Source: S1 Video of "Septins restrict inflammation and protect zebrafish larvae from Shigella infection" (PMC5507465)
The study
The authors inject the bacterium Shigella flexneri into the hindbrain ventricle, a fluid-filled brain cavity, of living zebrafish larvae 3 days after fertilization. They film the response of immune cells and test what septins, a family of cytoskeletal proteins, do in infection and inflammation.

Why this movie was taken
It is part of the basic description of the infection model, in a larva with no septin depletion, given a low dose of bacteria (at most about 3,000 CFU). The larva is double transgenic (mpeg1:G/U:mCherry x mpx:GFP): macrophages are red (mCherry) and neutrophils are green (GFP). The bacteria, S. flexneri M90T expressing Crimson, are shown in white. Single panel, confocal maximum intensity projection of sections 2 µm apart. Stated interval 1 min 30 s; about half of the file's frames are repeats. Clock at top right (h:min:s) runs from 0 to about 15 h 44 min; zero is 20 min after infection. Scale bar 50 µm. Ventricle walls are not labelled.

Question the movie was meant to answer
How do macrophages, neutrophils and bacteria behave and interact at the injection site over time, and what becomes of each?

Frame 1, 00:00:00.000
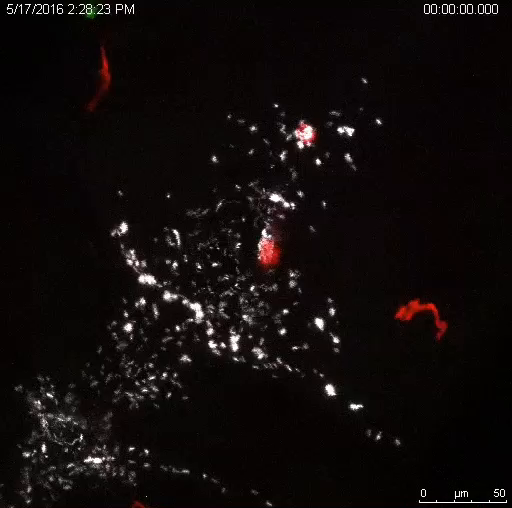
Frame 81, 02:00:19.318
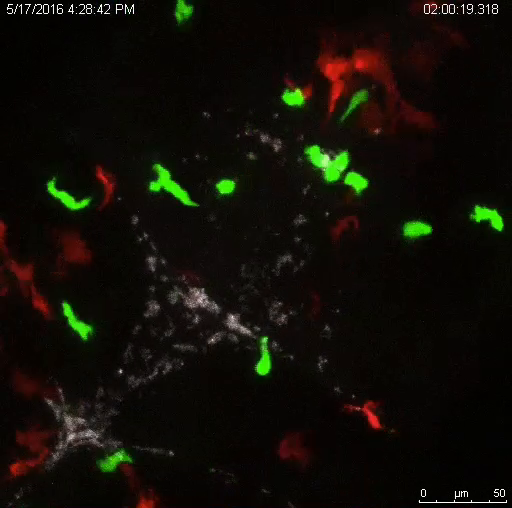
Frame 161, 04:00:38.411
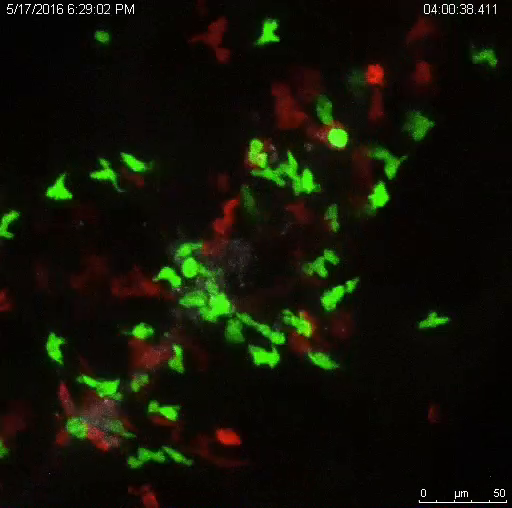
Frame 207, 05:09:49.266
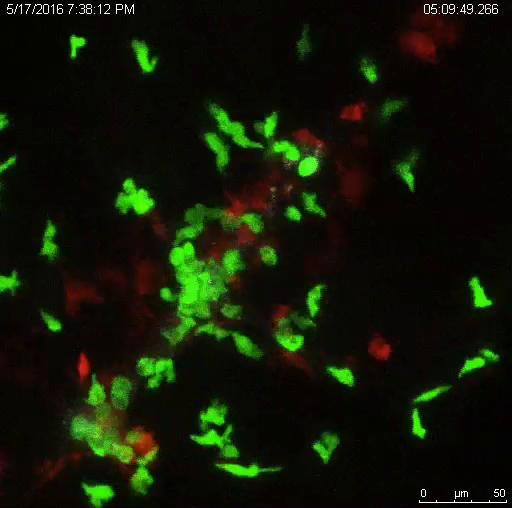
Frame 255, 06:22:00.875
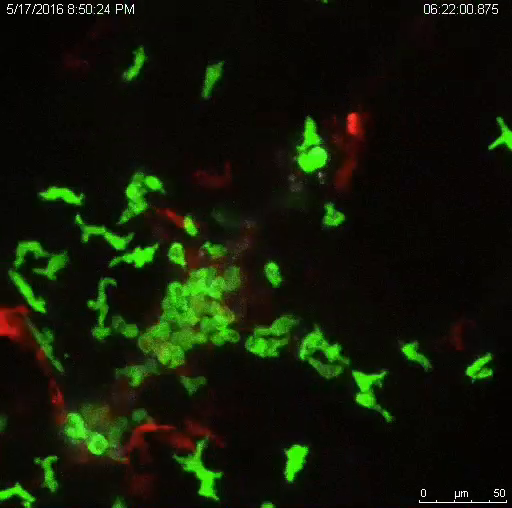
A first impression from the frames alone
The larger central deposit and a lysed macrophage there fail to start a swarm for over an hour, while the smaller upper deposit does. Seen: neutrophils pile onto the upper cluster from about 1 h 36. The central macrophage loses its mCherry at about 1 h 30, yet at 2 h 12 only a couple of neutrophils are near its remains, and the dense central bacterial line stays largely unoccupied until after 2 h 42. It is packed by about 3 h 40. Inference: neither bacterial amount nor macrophage lysis alone sets where swarming begins. A pioneer neutrophil dying, contact with a still-living infected macrophage, access from nearby tissue, or lysis into open fluid that dilutes signals could decide it.

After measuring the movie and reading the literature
Neutrophils pass one burst macrophage, swarm elsewhere first
In one infected fish larva, neutrophils piled onto a small bacterial deposit beside which they already stood, while a larger deposit and a macrophage that burst about a tenth of a millimetre away drew no lasting crowd for over an hour, although neutrophils passed by.

The observation holds, in one larva with one macrophage of each kind. What causes it is untested: depth, death and signals could not be measured, and the other movies show no macrophages.

Neutrophils pile onto the upper deposit between 1:36 and 1:39 and stay: 28 of 28 frames to 2:59 are occupied. The central line, with almost twice the bacterial signal in a 25 µm disc, holds no more neutrophils than a randomly placed disc until about 3 h, and reaches 15% cover at 196 min against 105. The lower-left deposit is slower still, at 244 min. The packed upper macrophage is, however, as bright as the centre in a 10 µm disc.

The central macrophage loses its mCherry between 1:30 and 1:33 and its bacteria remain as a ring. A neutrophil passes within about 10 µm in projection 3 min later, others at 1:51 and 2:00, and none stay. Later visits, up to 21 min in a run, lie near the upper edge of chance. A burst was therefore not sufficient here to hold passing neutrophils, unless they were at another depth; some were dim.

The upper macrophage differs from the caption. It was compact from frame 1, was touched and shifted at 1:36 while still red, and lost its colour under the pile. Contact came before visible lysis, but lysis may have fed the swarm. Contact is not sufficient either: at frames 33 and 45 neutrophils touched or overlapped both red macrophages without a swarm.

The reader's conclusion that neither amount nor lysis alone decides is only partly supported. In a test without chosen sites, position towards the upper right predicts early filling in 4 of 6 movies (this one, S2, S3, S7) but not S6 or S8. Denser tiles also fill earlier in 2 of 6 (S2, S3), with weak trends here and in S6, none in S7 and an opposite trend in S8. So amount is not excluded. Simple entry distance fails too: early neutrophils here were evenly split left and right and the left edge was busiest. My reading, at about even odds, is that the first swarm formed where neutrophils already stood beside a damaged target, and the centre filled as numbers rose.

The paper reports the upper event and progressive accumulation, without comparing deposits. Scavenging of dying Shigella-infected macrophages is known, and a clustering requirement for swarms is known from wounds. What is left is one paired example of modest interest.

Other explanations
1. Bacterial amount matters after all (15%, may add to the main one). For: denser tiles tend to fill earlier in S2 (rho -0.48, p 0.011) and S3 (-0.43, p 0.026), weakly here (-0.34, p 0.085) and in S6 (-0.35, p 0.075). Against: S7 -0.09, S8 +0.34; here the densest tile ranks 10th of 27. U is as dense as C at 10 µm scale, so local packing could count.
2. Contact with a still-red infected macrophage (15%). For: U was red when touched. Against: a neutrophil overlapped red M at frame 33 and another touched U at frame 45 with no swarm.
3. Death of the U macrophage, as the caption implies (15%). For: it loses colour within minutes. Against: contact came before visible loss; M's cleaner burst held nobody, though its signal may have been diluted.
4. Pioneer neutrophil death (3%): no dead pioneer seen at 1:30-1:42; the bright round body appears near 3:00.
5. Depth: the early passers at C and M are dim (frames 65-67) and may lie at another depth; brighter ones cross from 2:03. Not excluded.
6. Artefact (<3%): drift, bleaching or repeated frames cannot give one-interval loss in one cell and opposite cover at two sites.

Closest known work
Nearest opened: PMC3764221 (by keyword). Infected macrophages round up, burst and are engulfed by patrolling neutrophils; same bacterium and host. Not seen there: a burst macrophage that neutrophils pass by, compared with a swarmed one.
PMC7372224 (by keyword): in zebrafish wounds, swarms need clustering and mutual reinforcement at a necrotic core; it cites a critical threshold of initial clustering. That already predicts that a lone death may fail to start a swarm. Wound, not ventricle.
PMC8298094 (by keyword): zebrafish swarms form round a pioneer neutrophil; 50% of larvae had persistent and 14% transient ones.
PMC3063765 (abstract only): swarming round Listeria-bearing dendritic cells.
Left as new: one paired example in an infected ventricle.

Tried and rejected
Withdrawn from my first version: that the nearest neutrophils to M were usually too far (>40 µm) to respond, since a check finds them at 10 µm by 1:36; that the spatial order repeats in 4 of 5 movies, because sites in a check and 38 were hand-placed after viewing (the tile test gives 3 of 5); and that bacterial amount is ruled out (it predicts filling in 2 of 6 movies). Also rejected: nearest image edge as entry rule; complete exclusion from the centre. First red measure masked green pixels and was replaced; first threshold missed dim S2 cells and was lowered. No single-cell tracking at 3 min spacing.

